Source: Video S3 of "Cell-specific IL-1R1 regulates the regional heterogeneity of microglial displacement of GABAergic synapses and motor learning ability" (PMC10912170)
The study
The authors examine how microglia contact neuronal cell bodies in the adult mouse cortex, and test what the cytokine IL-1β and its receptor IL-1R1 do in this, using tissue imaging, drugs, knockout mice and cell culture.

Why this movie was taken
It is one of a pair (Videos S3 and S4) filming primary mouse microglia added to primary cortical neurons in a glass-bottom dish. Microglia come from newborn CX3CR1-GFP/+ mice and express GFP (green); neurons come from C57BL/6J embryos and carry no stated fluorescent label. Green is overlaid on a greyscale transmitted-light image. The pair compares vehicle with IL-1Ra (500 ng/ml), an antagonist that blocks IL-1R1. This file is probably the vehicle control, judging only by order; the treatment is not confirmed. Single panel; a white asterisk is printed but not explained. Confocal imaging; frame interval, duration and scale are not given.

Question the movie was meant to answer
Do the microglia move relative to neuronal cell bodies in this culture, and if so, in which direction and how fast?

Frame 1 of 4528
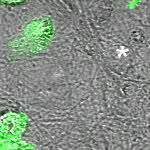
This culture puts primary microglia, the brain's resident macrophages, onto a mat of cortical neurons, stripping their encounter down to two main cell types. The microglia express GFP from the Cx3cr1 locus; the neurons are unlabelled, so their somata and neurites must be read from transmitted-light texture. Microglia generally crawl by extending actin-rich protrusions, adhering and retracting the rear, steered by cues such as nucleotides and chemokines. The experiment asks whether IL-1β acting through IL-1R1 contributes to their approach to neuronal cell bodies. File order alone suggests the vehicle control, in which that signalling would be intact, but nothing in the image confirms it.

At the start, the microglia are not ramified as in adult cortex. One lies spread and isolated, with a bright, thick body tapering into a fainter sheet, probably a thin lamella or a trailing rear; a single frame cannot say which end leads. Near it, a rounder, brighter mass, probably more than one microglia packed together, contains dark inclusions that could be vacuoles or ingested material. The tip of another microglia enters at the field edge above the asterisk. Fine linear texture across the mat fits bundled neurites. The unlabelled area by the asterisk may hold the neuronal soma of interest, but its outline is unclear. No microglia touches that area yet, which leaves a gap against which approach can be judged.

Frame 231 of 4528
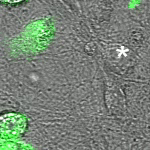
The isolated microglia stays anchored and probes its surroundings without crawling. Its thick, inclusion-bearing end nearest the asterisk holds almost the same position, while the thin GFP-filled sheet on the opposite side shifts its faint margin, and a wisp of GFP along its lower flank brightens and dims but does not disappear. This fits a lamella and a fine process whose actin extends and withdraws without adhesions firm enough to pull the body along, although signal this weak could also fluctuate with focus. The sheet is therefore not yet identifiable as a front or a trailing rear. The packed microglia also stay put.

The unlabelled cells are easier to read now: a smooth curved border below the asterisk suggests a large rounded soma, probably the neuron being marked. That is mostly better image clarity, not growth. The gap to the nearest microglia has not measurably closed, so any attraction to this soma has not yet produced net migration.

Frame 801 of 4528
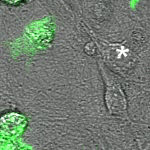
The isolated microglia redistributes its cytoplasm without travelling. Its thick body becomes rounder and more sharply set off as the lower flank draws in, leaving the GFP-filled sheet as a thinner, separate apron on the side away from the asterisk. The faint wisp below this sheet strengthens over the first half of the interval into a strand reaching down, then persists to the end; it is probably a thin protrusion or retraction fibre. Actomyosin contraction around the body, with the sheet still adherent, would explain this. The edge facing the asterisk hardly advances, so the cell has changed shape but shows no directed approach.

The packed microglia stay in place while their inclusions shift, and the dark one fades from view, consistent with vesicle movement or a change in focal depth. The microglia at the field edge above the asterisk narrows its visible tip late in the interval, losing about a fifth of its area, perhaps the start of a withdrawal.

Below the asterisk, an unlabelled cell now shows a tapered soma and thick process, probably a neuron, though sharper focus could explain its clarity.

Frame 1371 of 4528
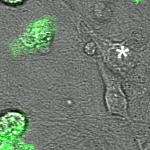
The isolated microglia retracts one thin extension and remodels its lower margin while staying attached in place. The strand below its sheet fades to almost nothing over the second half of the interval, favouring withdrawal of a thin process, although loss from focus could contribute. Meanwhile, a GFP-poor lip emerges beneath the thick body and becomes a small rounded lobe. This is probably a membrane ruffle or bleb, too thin to hold much cytosolic GFP, though an unlabelled neighbour at the same edge could look similar.

By the end, coarse, rounded texture extends from the body into the sheet, blurring the boundary seen earlier; cytoplasm or vacuoles have probably shifted back, so that separation was not a lasting step in polarisation. The edge facing the asterisked soma still has not advanced.

A second microglia, at the field edge above the asterisk, steadily withdraws its visible part away from that soma. Only its tip is in view, so this could be process retraction or whole-cell migration.

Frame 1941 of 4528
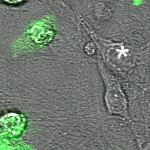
The isolated microglia again gathers its thick, inclusion-rich body into a compact mound while its thin sheet stays spread, so the mixing of body and sheet in the last note was transient. The GFP-poor lobe under the body disappears early, and a similar pale lip appears on the opposite flank, then vanishes as that flank tightens into a sharp, rounded border, which softens again by the end. Such short-lived, shifting lips favour membrane ruffles or blebs over an unlabelled neighbour. Cycles of cortical actomyosin contraction and relaxation probably drive this, while adhesions under the sheet hold. The edge facing the asterisked soma makes no sustained advance.

The microglia at the field edge above that soma now extends back into view, mostly in the second half. Its earlier withdrawal was therefore reversible and not evidence of departure.

The packed microglia put out a faint GFP-containing fringe, probably a thin exploratory lamella, but their bodies stay put. The neuronal somata hardly move, so the gap persists.

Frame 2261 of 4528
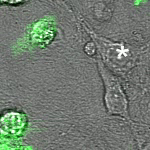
The isolated microglia may be starting to polarise toward the asterisked soma, though it has barely moved. A pale, GFP-poor lip appears intermittently low on its soma-facing flank; late in the interval, a faint curved edge stands off that same side, ahead of the thick body. This is probably a thin lamella, where branched actin pushes the membrane forward but little cytosol enters, although a membrane fold or an underlying neurite could look similar. Meanwhile, the refractile inclusions gather toward this flank, and the opposite sheet becomes fainter and draws in slightly at its tip. Together these changes favour the sheet being a trailing rear, but the body advances so little that this stays provisional.

The microglia at the field edge changes from a rounded tip to an irregular, broader one, still without clear approach. The packed microglia keep their faint fringe beside nearly stationary bodies. The neuronal somata hold their positions, so any gain in proximity must come from the microglia.

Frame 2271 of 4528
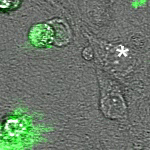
The isolated microglia now has a clear front-to-back asymmetry facing the asterisked soma, but its change falls across an abrupt break. Every cell and the focus shift at once, then almost nothing moves. The break sits at the midpoint of the recording, and the companion film also breaks at its own midpoint, so two separate clips have probably been joined, perhaps around a planned addition to the dish; no speed can be read from it. After the break, a broad lobe with a folded, refractile rim projects toward the soma where the faint curved edge stood. It carries a trace of GFP, far less than the body but above background, which supports a ruffling lamella or large bleb that excludes most cytosol, though an overlapping unlabelled cell remains possible. The opposite sheet shrinks to a wisp, as expected of a retracting rear, while the GFP-rich body rounds up without advancing.

The packed microglia spread a much wider fringe with finger-like extensions, so protrusion is not confined to one cell, although focus may exaggerate it. The tapered neuron looks rounder and the asterisked soma loses its clear border and shows bright granules, changes that a new focal plane could produce. The neurons have not crawled: they move together with the background texture, by about a fifth of a microglial body diameter, as a displaced field would.

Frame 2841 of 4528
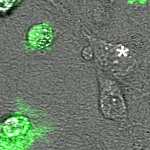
The isolated microglia abandons its asymmetry toward the asterisked soma by drawing the lobe back into its body. The lobe shortens steadily while still joined to the body, its refractile rim crumpling to a small remnant before disappearing soon after mid-interval. This makes an overlapping unlabelled cell less likely and favours a microglial ruffle or large bleb, probably pulled in as cortical actomyosin reassembled beneath the membrane. The GFP-rich body enlarges in outline by roughly a fifth as the lobe goes in, as expected if the lobe's membrane and cytosol rejoin it; uptake of an unlabelled object would look similar and remains possible.

Afterwards the cell is almost round, with scant GFP fringes along its lower margin and no dominant front. The lobe therefore never became an adhesive front that could pull the body forward, and my reading of the opposite sheet as a trailing rear loses support.

The packed microglia keep thin, finger-like extensions while one body becomes a more sharply bounded oval. The neuronal somata hold position, so the gap remains open.

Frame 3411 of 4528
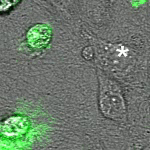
The isolated microglia starts ruffling again, but now on its lower flank and the side away from the asterisked soma. A thin, GFP-poor lip with a refractile, folded edge spreads early from the scant fringe there, partly collapses, then re-forms in about the same place by the end. This repeated rise and fall suits actin-driven membrane that folds back because its adhesions are weak, more than a single bleb. The rounded body tilts and its inclusions rearrange, but its soma-facing edge does not advance. Protrusion has therefore switched sides since the earlier lobe, which argues against steady guidance toward this soma.

The microglia at the field edge above that soma extends a narrower tip slightly farther into view, a small move in the right direction but within its earlier back-and-forth range. The packed microglia keep a broad GFP-containing fan, probably an adherent lamella, whose fingers shift while the bodies stay put. The neurons barely move, so no contact forms.

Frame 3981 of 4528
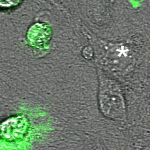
The isolated microglia sends ruffles around much of its perimeter without committing to a direction. The lip on its lower flank and the side away from the asterisked soma first sharpens into a long, folded ridge, then breaks into separate spike-like projections, probably ruffle folds seen edge-on or stiffened by bundled actin. Those on the far side then withdraw, while the lower projection nearer the soma rounds into a rimmed lobe carrying faint GFP, so some cytosol enters it. Late on, a GFP-poor loop also arises from the top of the body. Local bursts of actin assembly that fail to form lasting adhesions would explain this turnover. The body stays almost in place and its soma-facing edge does not advance, further weakening the case for steady guidance.

The microglia at the field edge above the soma narrows its visible tip without approaching further. The packed microglia rearrange their fan beside nearly stationary bodies, and the neurons hold position, so the gap persists.

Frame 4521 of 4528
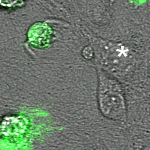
The isolated microglia extends ruffles toward the asterisked soma again, but ends the movie without migrating to it. Its lower lobe collapses early, while the loop on top leans toward the soma. From mid-interval, folded, GFP-poor membrane spreads along the soma-facing flank and a GFP-containing ridge juts below it. The flank's folds then crumple and the ridge withdraws, leaving a long, thin fold arching from the top toward the soma. A second fold persists on the opposite lower side, so actin-driven protrusion probably has no single stable front. The round body shifts only marginally toward the soma, suggesting that these sheets gain too little adhesion to pull it.

The packed microglia lengthen one slender finger toward the tapered neuron, while their bodies stay put. The field-edge microglia flattens its visible tip into a broader, shallower margin, drawing back slightly from the soma with little loss of visible area. The neuronal somata hold position, and no microglia reaches one. Vigorous probing without directed migration does not test IL-1R1's role, since the treatment is unconfirmed.

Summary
Microglia explore by pushing out actin-driven membrane; they crawl only if that membrane adheres and myosin pulls the body after it. In this culture, GFP-expressing microglia protruded repeatedly but their bodies barely travelled.

From frames 1 to 1941, the isolated microglia kept a thin sheet spread on the side away from the asterisked soma while its thick body repeatedly rounded and relaxed. By 2261 a faint GFP-poor edge faced that soma, and the GFP-rich outline had shrunk by about 15%, from its far and lower sides, without its soma-facing edge advancing. Between 2261 and 2271 the recording jumps. A large lobe with only a trace of GFP then faced the soma, and the old sheet had shrunk. The lobe was withdrawn by 2841, as the body enlarged. Ruffles then formed on the far and lower sides (3411), around much of the perimeter (3981), and on opposite sides, including toward the soma (4521). The body ended almost round, probably because ruffles folded back without firm adhesion. There is precedent: RhoB-depleted cultured cells ruffle around the periphery, round up, and make little net movement while round (PMC3376739).

The packed microglia held their place but kept a wide, fingered fan after the jump. The field-edge microglia's visible tip advanced and withdrew.

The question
Partly answered. Microglia move their membranes vigorously, but none shows sustained migration toward a neuronal soma or makes contact with one. Frames 1, 1371 and 2261 show the isolated cell's soma-facing edge within about a twentieth of a body diameter of its start; 3411 and 4521 show the body staying within about a tenth of a diameter after the jump, with roughly two body diameters still separating it from the asterisked soma. Its protrusions point toward that soma at 2271 and 4521 but elsewhere at 3411, so no direction persists. Net body speed is near zero within each continuous stretch, but no rate can be given without frame interval and scale.

The companion film (Video S4) differs: a microglia travels about one and a half body diameters toward its asterisked soma before that film's break, continues afterwards and reaches the soma. Microglia in these cultures can therefore migrate to a soma, and the stillness here is not forced by the assay. If file order is right, the vehicle-treated cell stayed and the IL-1Ra-treated one approached; if it is wrong, the reverse holds. One tracked cell per film and unconfirmed treatment prevent any conclusion about IL-1R1.

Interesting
First, the two microglial groups diverge across the jump: the isolated cell loses its sheet and rounds up, while the packed cells spread a fan that persists to 4521. The companion film also breaks at its midpoint, so a planned addition or a join between two clips is likelier than an accident. Cell contact might stabilise adhesion, or an addition might affect them differently. Moderately sure of the difference, unsure of cause. Test with mock additions, comparing isolated and clustered cells with labelled actin and paxillin.

Second, the asterisked cell loses its clear rounded border and shows bright granules, and the tapered cell becomes rounder, all at once by 2271, with little change afterwards. This could be neuronal stress or swelling during a gap, which might change the cues microglia receive, but a new focal plane explains it at least as well, since the whole field shifts then. Low confidence. Test with neuronal calcium and viability reporters plus focus-stabilised z-stacks.

Third, a small, round, granular body beside the asterisked soma is faintly visible from frame 1 and persists to 4521 without microglial contact. It carries essentially no GFP, unlike a similarly placed small body in the companion film, so it is probably not a microglial fragment. It may be a dying cell or debris failing to attract these phagocytes. Low confidence in its identity. Test with annexin V and a nuclear dye.

